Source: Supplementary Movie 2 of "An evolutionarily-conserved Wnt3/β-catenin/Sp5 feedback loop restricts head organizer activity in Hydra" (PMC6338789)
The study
The authors work on the freshwater polyp Hydra, normally a tube with a head (a dome, the hypostome, ringed by tentacles) at one end and a foot (basal disk) at the other. They silence the gene for the transcription factor Sp5 by electroporating siRNAs and ask what it does in body patterning and regeneration.

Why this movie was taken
It is a feeding test on a live, intact (not amputated) HySp5(RNAi) animal given live Artemia as prey. Supplementary Movie 1 is the matching scramble(RNAi) control. One panel, pale animal on a dark background; no fluorescent marker is described, so colours are not reporters. The file has 450 frames, about 221 of them distinct. Time interval, playback speed and scale are not stated and no clock or scale bar is seen in the frames supplied. The delay after siRNA treatment is not stated for this movie; the related feeding figure used animals 4 days after the third electroporation.

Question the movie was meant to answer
How does an intact HySp5(RNAi) animal behave when offered live prey, and which parts of its body, if any, interact with the prey?

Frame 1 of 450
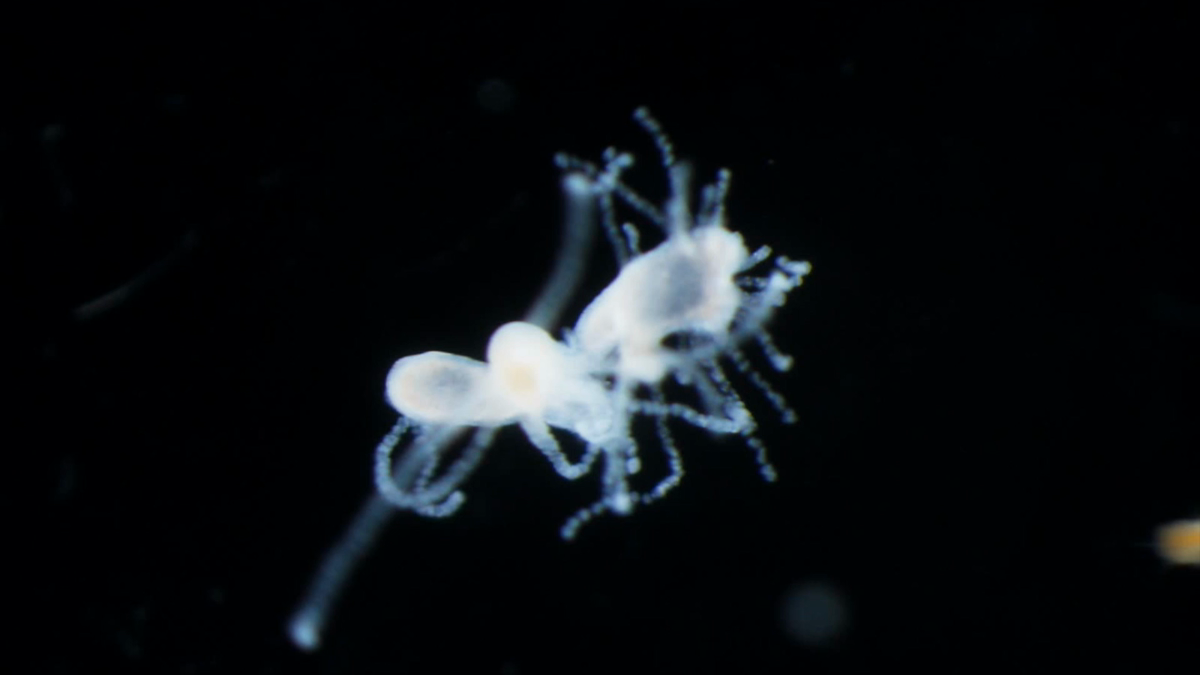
A Hydra normally has one head organizer at the tip of its two-layered tube, where Wnt/β-catenin signalling maintains the hypostome while inhibitory signals keep other heads from forming along the column. Sp5 restrains that signalling, and in other work a transient knock-down was enough to induce extra heads along the body (PMC11201823). The test here is whether extra head structures can actually feed. In a normal polyp, tentacle battery cells discharge nematocysts into touching prey, the tentacles contract toward the mouth, and the hypostome opens to swallow; chemicals released by the wounded prey, notably reduced glutathione, help trigger the later steps.

This animal has already lost the single-axis plan. Its body is lobed, and tentacles arise from several separate regions instead of one ring, their beaded surface consistent with battery cells packed with nematocytes. At least two swollen domes bear or adjoin tentacles and are probably hypostomes, but no open mouth is visible. Ordinary buds could add branches, though a later account of this protocol starts from budless animals (PMC11201823). Of two long, out-of-focus stalks, one continues from its bright tip as a thin beaded thread, so it is a tentacle bending into focus; the other, faintly cross-banded, is probably a tentacle too, with a foot not excluded. The tentacles are spread or gently curled and hold no prey. The first nauplius is only entering the field, well out of reach, so feeding has not begun.

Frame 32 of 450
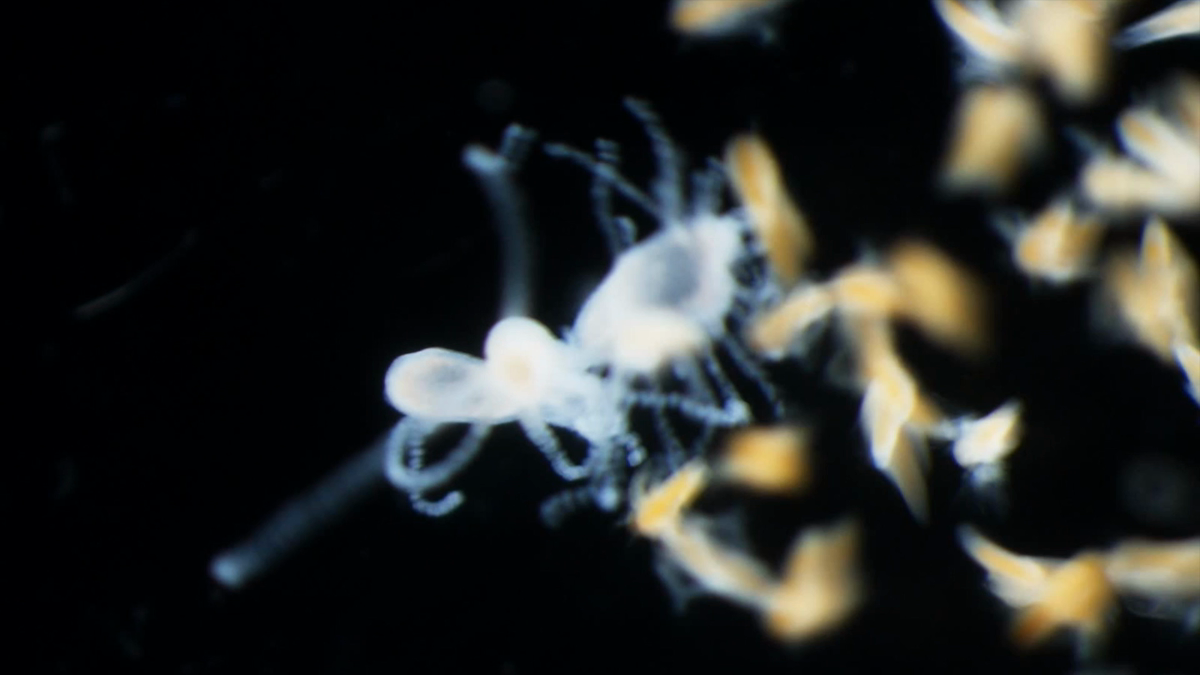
The polyp has gone from waiting to its first encounters with prey. A dense group of Artemia nauplii, yolk-tinted and with visible limbs, enters from one side; they were probably just added and are swimming or being carried along. They reach the tentacles of the nearer head-like end first, by about frame 26. One pale, blurred nauplius crosses that crown and overlies the lower tentacle bases in this frame, but it is still gliding steadily across the animal, so it is probably above or below the tentacles and not caught. Others now lie beside the crown and the lower tentacle cluster.

A discharging battery cell can pierce and tether prey within milliseconds, so a captured animal should stop or pivot where it touched. None clearly does so yet, no tentacle bends toward a mouth and no mouth opens. The farther domes have no prey, so their feeding ability is untested.

The two long, out-of-focus stalks swing gradually away from the incoming swarm while the domes barely move, probably pushed by water flow, though muscle-driven bending is possible.

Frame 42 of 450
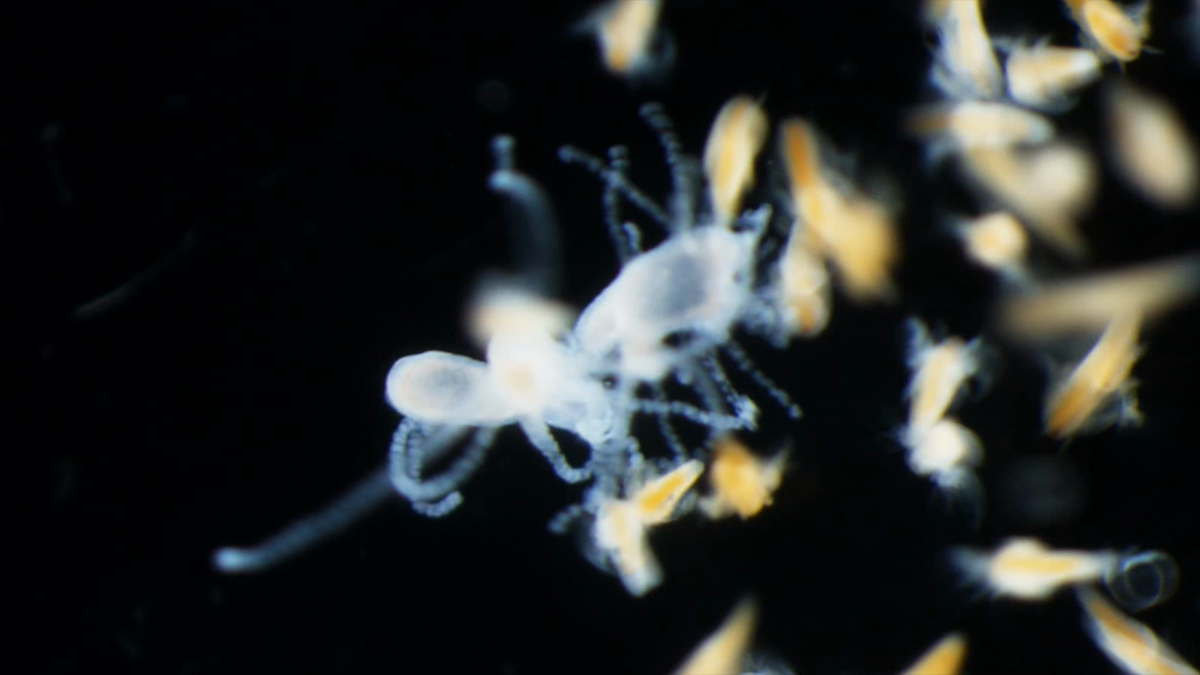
The polyp is probably starting to hold prey at its nearer tentacle groups. The pale, blurred nauplius that overlay the lower tentacle bases glides on across the body and now lies beside the middle rounded dome, so the nearer crown did not catch it and it probably passed at another depth.

Better capture candidates are the nauplii at the tentacles themselves. One stays beside the upper crown. Two more remain by the lower tentacles, and a pale one settles against that cluster, turning but staying close while free nauplii elsewhere keep shifting. That fits tethering by discharged nematocyst threads, with venom not yet having stilled the prey, though chance lingering is possible. No tentacle carries prey to a mouth and no mouth opens.

The upper stalk bows while its beaded end swings, either by muscle contraction or in water disturbed by nearby prey. The long stalk barely moves, which argues against one uniform current. The farthest dome and its curled tentacles remain untested.

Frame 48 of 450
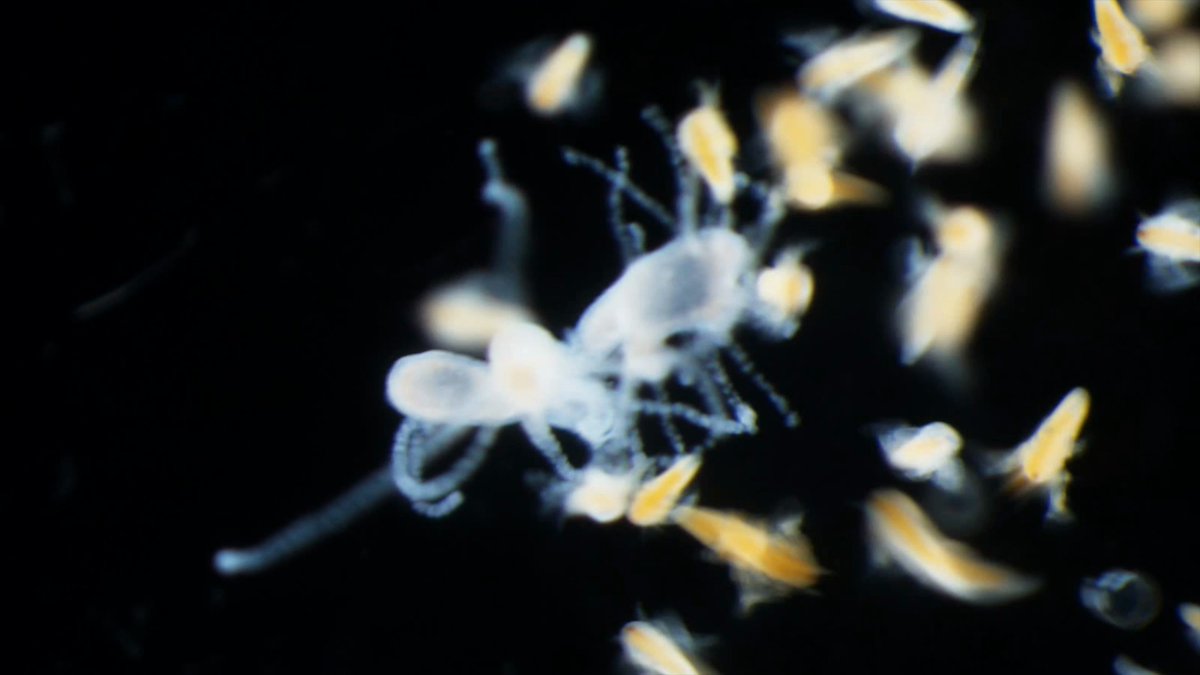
The polyp's two nearer tentacle groups now look more convincingly engaged with prey. At the lower cluster, one yolk-rich nauplius keeps nearly the same position and angle while free animals shift and turn, as expected if discharged nematocyst threads anchor it. Its pale neighbour swings round and ends closer to the tentacle bases. A shortening tentacle could have reeled it in, but its own limb strokes could do the same, and the tentacle beneath is hidden. A third, darker nauplius pivots outward and may still be free.

At the upper crown, one nauplius stays among the tentacles and another turns end-on beside the tip of the dome. Neither is visibly being swallowed, so two capture-capable sites are likely, but two working mouths are not shown.

The blurred nauplius that had been gliding across the body slows sharply and comes to a stop beside the middle dome, at the base of the upper, flexing tentacle. A first contact with that tentacle would explain the stop, but it is too recent to call capture. The far dome and its curled tentacles stay still, with no prey touching them.

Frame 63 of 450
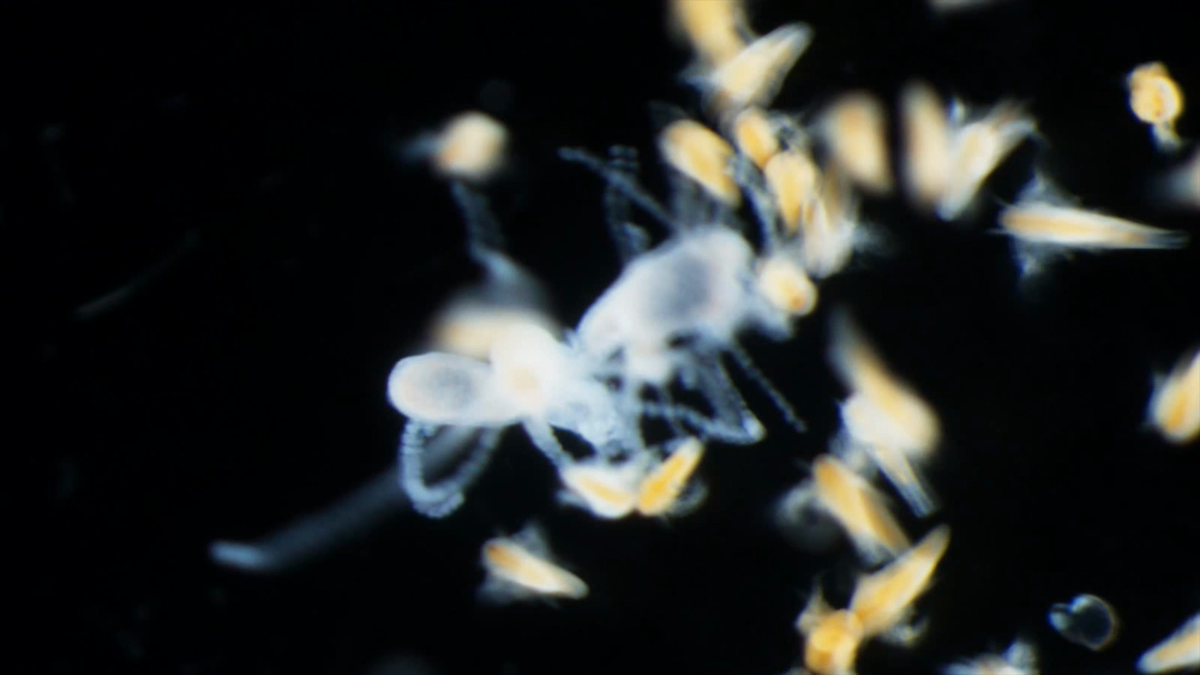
The polyp is now keeping prey at both nearer tentacle groups, which strengthens the case that their battery cells are working. At the lower cluster, the same two nauplii stay against the tentacles, the pale one settling almost lengthwise, while the darker third swims off and so was never held. At the upper crown, one nauplius remains among the tentacles and another beside the dome tip, and two or three more gather close by. Some of these may be newly tethered, but crowding or overlap in depth could look the same.

The nauplius that stopped beside the middle dome stays there throughout and overlaps its edge, so it may be held, probably by the tentacle rising behind it. That tentacle kinks, shortens and shows its beads more clearly. Another blurred nauplius comes to overlie its tip, but contact cannot be told from overlap in depth.

No mouth visibly opens, and the far dome's curled tentacles still touch no prey.

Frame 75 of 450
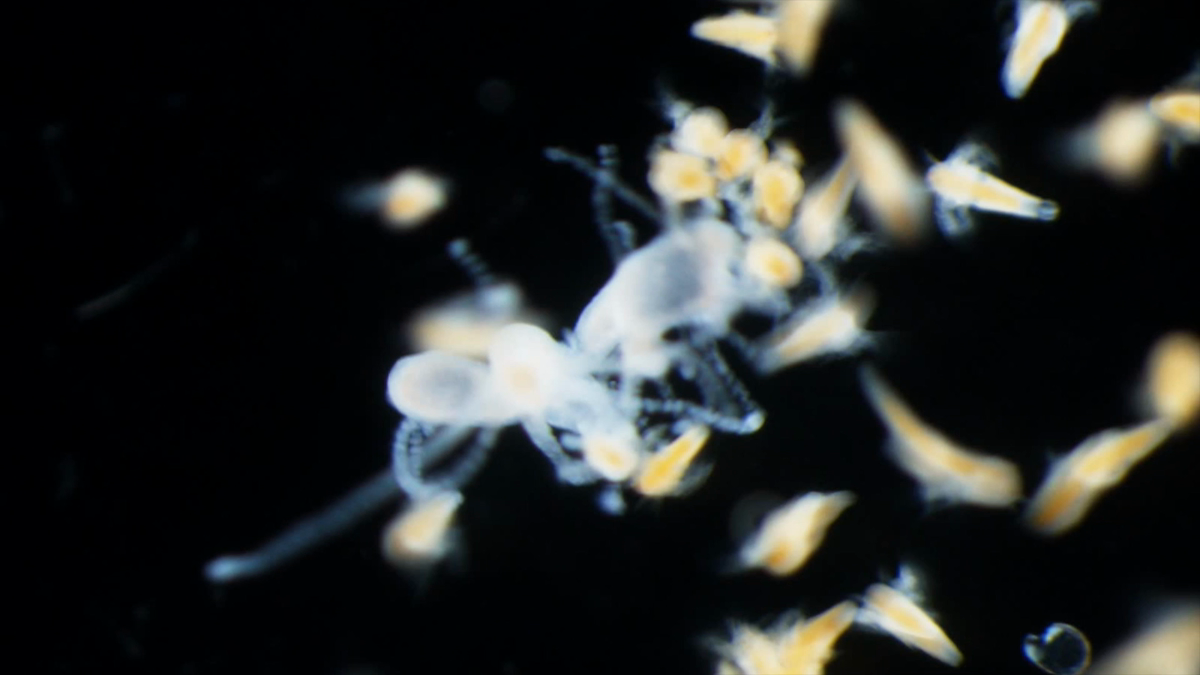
The polyp's far dome now has its first prey contact. A nauplius that was swimming free below the body moves to this dome's curled tentacles and stays against the loop, so a further tentacle-bearing region may be catching prey. Early tethering by nematocysts is likely, but the contact is too recent to exclude chance.

The upper crown now holds a tighter group of nauplii, several turned end-on among its tentacles, while the one beside the dome tip remains. Their persistence as free prey drift past favours capture. Another nauplius reaches this crown's outer side. At the lower cluster, the pale nauplius turns end-on and sits closer to the tentacle bases, consistent with tentacle contraction or its own struggling.

The upper, beaded tentacle shortens or tilts away from the blurred nauplius that overlay its tip, so its tip did not hold that one. The nauplius beside the middle dome, at the tentacle's base, stays in place. No mouth visibly opens, so only probable capture at several sites is supported, not ingestion.

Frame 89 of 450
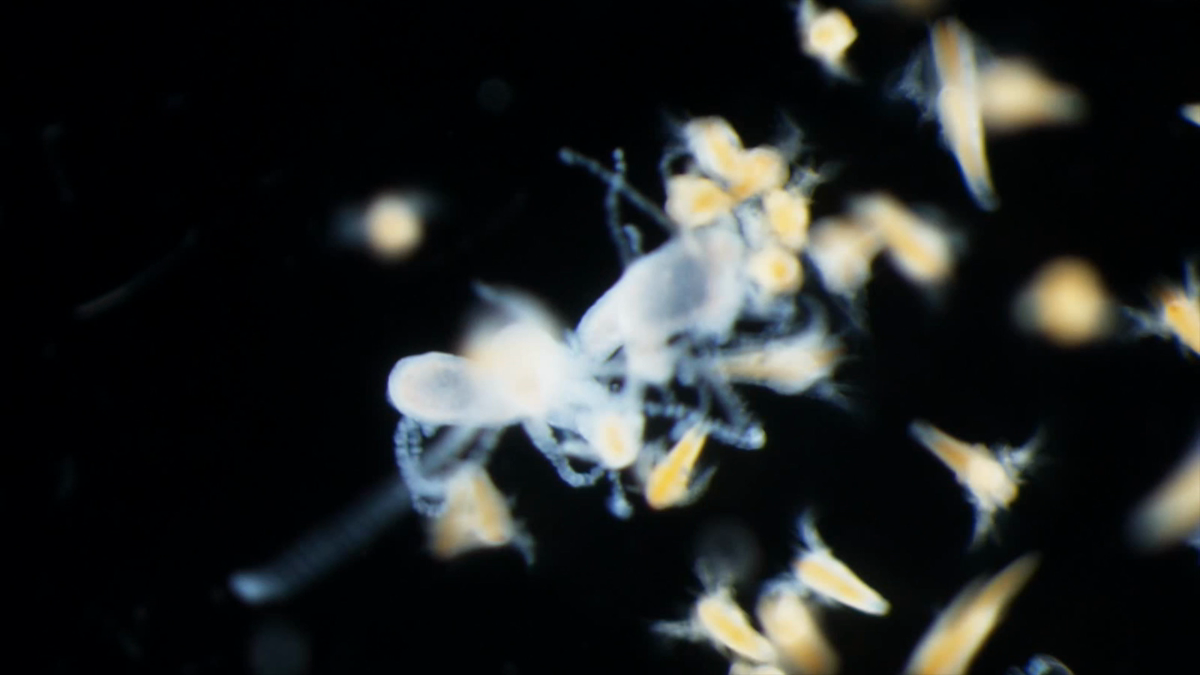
The polyp is probably moving from holding prey to drawing it in. At the upper crown, five nauplii shift slightly toward a dome that stays almost still. This fits tentacle muscle shortening while nematocyst threads keep the prey attached, although settling within a crowded group is possible. The outer nauplius also ends closer to the tentacle bases, with its tail inward and limbs outward.

The far dome's catch now looks more secure: its nauplius pivots and changes focus but stays against the curled tentacles while free prey keep travelling. At the middle dome, the pale nauplius slides farther over the surface as the adjoining tentacle folds inward. That resembles delivery, but blur hides any attachment.

The long stalk shortens a little, and its transverse bands become easier to see; these are probably battery-cell rings of a tentacle, though contraction wrinkles could look similar. The lower catches stay in place. No mouth visibly opens, so ingestion remains unproven.

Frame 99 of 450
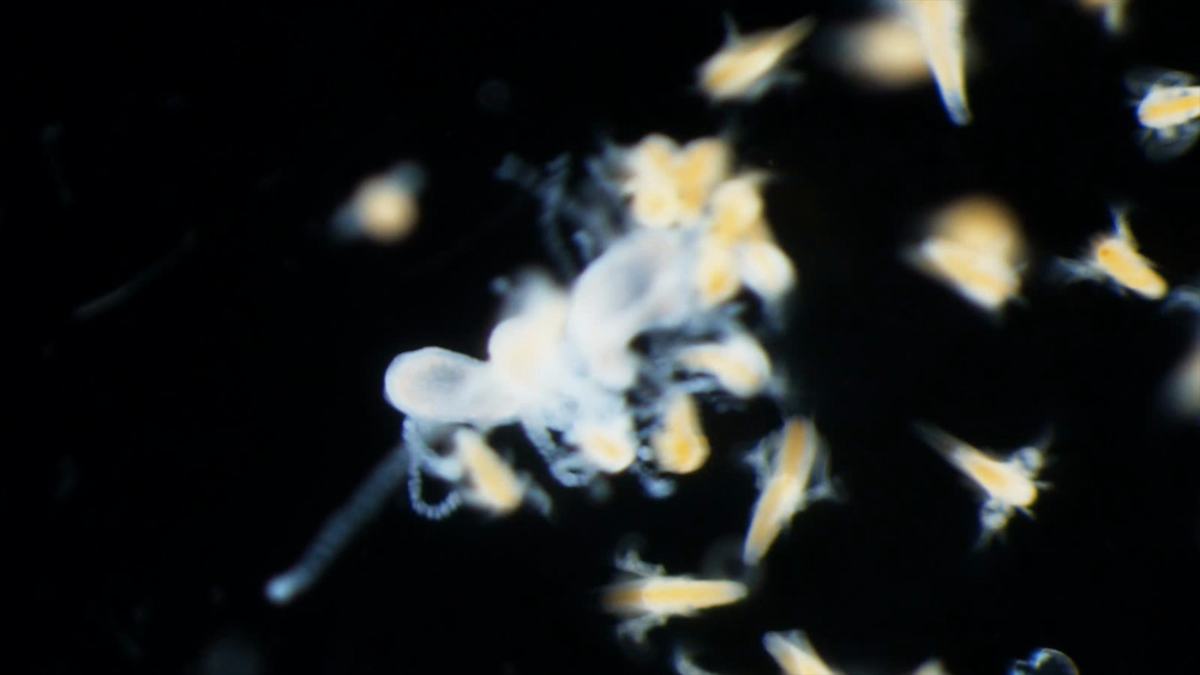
One body axis of the polyp now contracts, and this gives the best evidence yet that its prey are attached. The upper head end holds still at first, then draws quickly toward the middle dome by about a third of a nauplius length, and the nauplii at its crown travel with it while keeping their places around the dome. Free nauplii show no such shared movement. The outer nauplius swings tail-outward and back but stays beside the crown, as a tethered, struggling animal would.

The lower tentacles shorten and their prey end closer to the body. The far dome hardly moves, so the response is regional, yet its nauplius is drawn up nearer to it; several regions now probably hold prey. The long stalk also shortens. Such shortening is probably driven by longitudinal muscle fibres of ectodermal epithelial cells, either as part of prey transfer or as a general contraction, spontaneous or set off by struggling prey; tilt in depth may add to it.

The pale nauplius at the middle dome remains too blurred to separate from the tissue, and no mouth visibly opens.

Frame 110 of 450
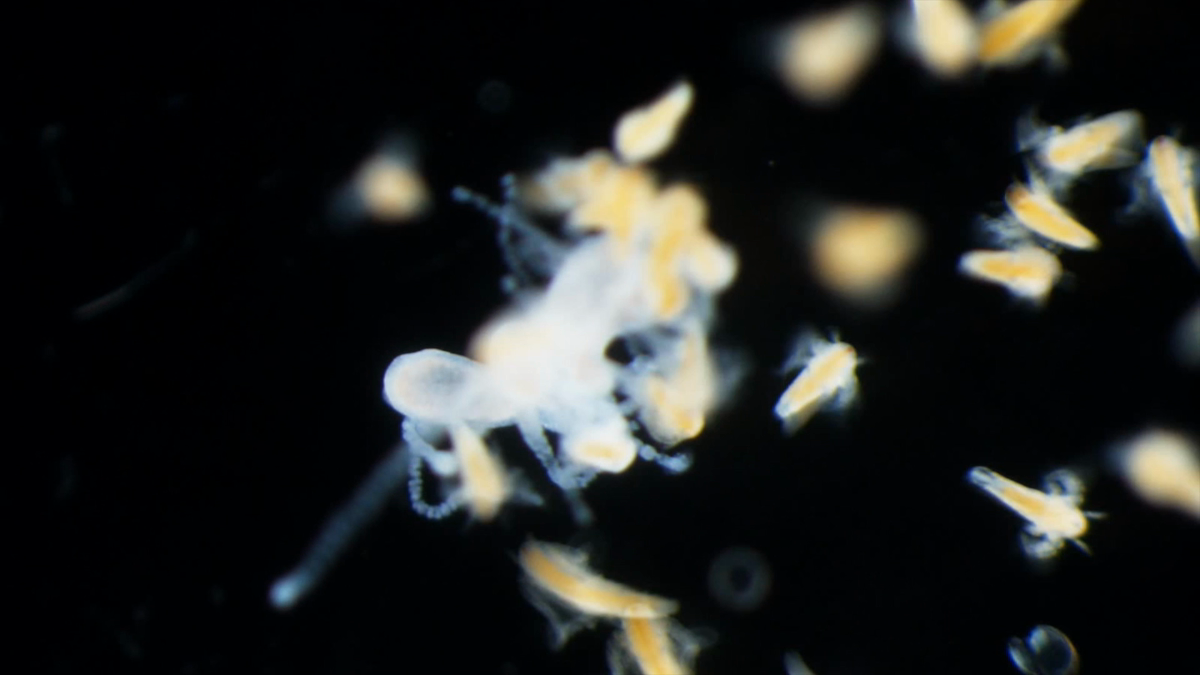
The polyp's upper head end keeps shortening toward the rest of the body, most likely through its ectodermal longitudinal muscle fibres, and carries its catch with it. The nauplii around this dome move inward as a packed group. The pale one at its outer edge swings out, then returns tightly against its neighbours, as tethered, struggling prey would.

The far dome and long stalk hold still, so this phase too is regional, as if separate axes act partly independently. The far dome's nauplius pivots in place beside the curled tentacles, strengthening the case for capture there.

At the lower cluster, the outer pale nauplius is drawn in until it overlaps its yolk-rich neighbour, probably by tentacle shortening. A free nauplius nearby swims past without being held, while another approaches the upper crown. The dark gap between upper column and lower tentacles is probably background, not a mouth; ingestion is still not visible.

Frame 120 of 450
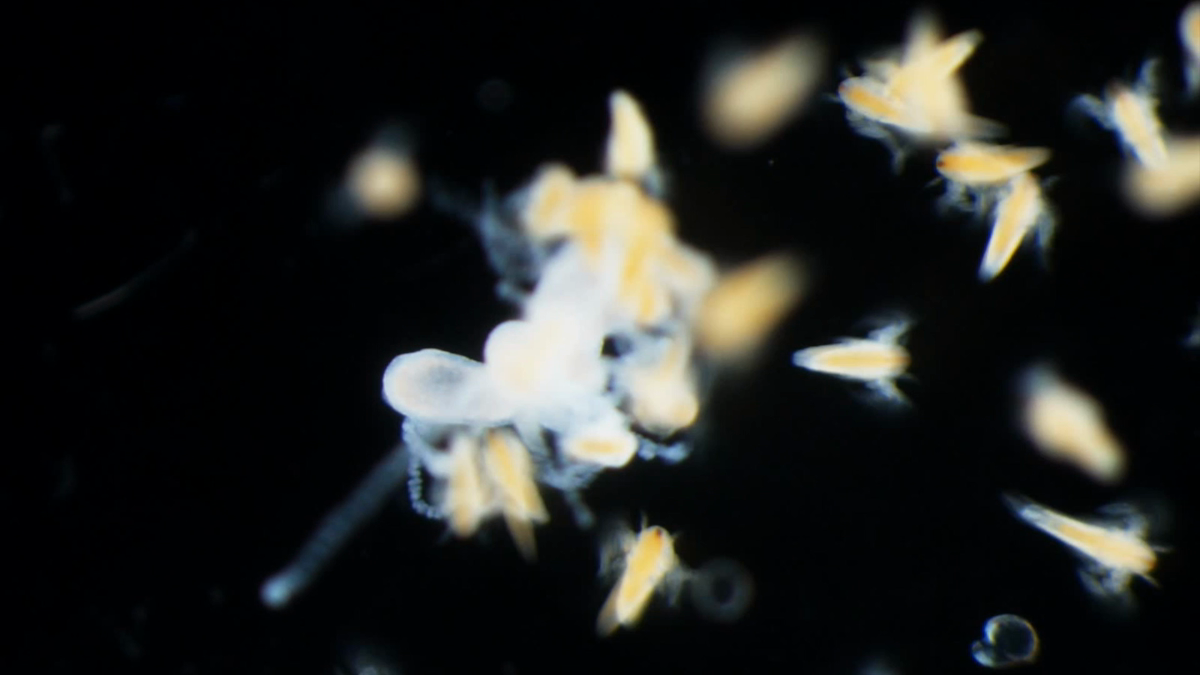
The far dome's tentacles now probably take a second prey. A nauplius swimming free below the body comes up, broad end first, and stops beside the one already there, which keeps its place by the curled tentacles. If its nematocysts have tethered both, this region can keep capturing while already loaded. The newcomer's contact is only a few frames old, so chance is not excluded.

At the upper crown, the outermost nauplius swings upright and ends against the packed catch, its narrow tail outward, consistent with tethering or being pulled in. The blurred nauplius that now overlaps the crown's other side may only be passing at another depth. Shortening of this axis has nearly stopped, suggesting that the contraction comes in bouts. At the lower cluster, the pale nauplius keeps turning in place, still alive but not escaping.

The middle dome had a faint warm centre before any prey arrived, so its tint alone is no sign of a meal. An elongated yolk band now lies across it, however, and early in the interval reaches past the dome's edge, where the pale nauplius had stopped. That prey is therefore probably lying over the dome, not inside it, and no mouth visibly opens.

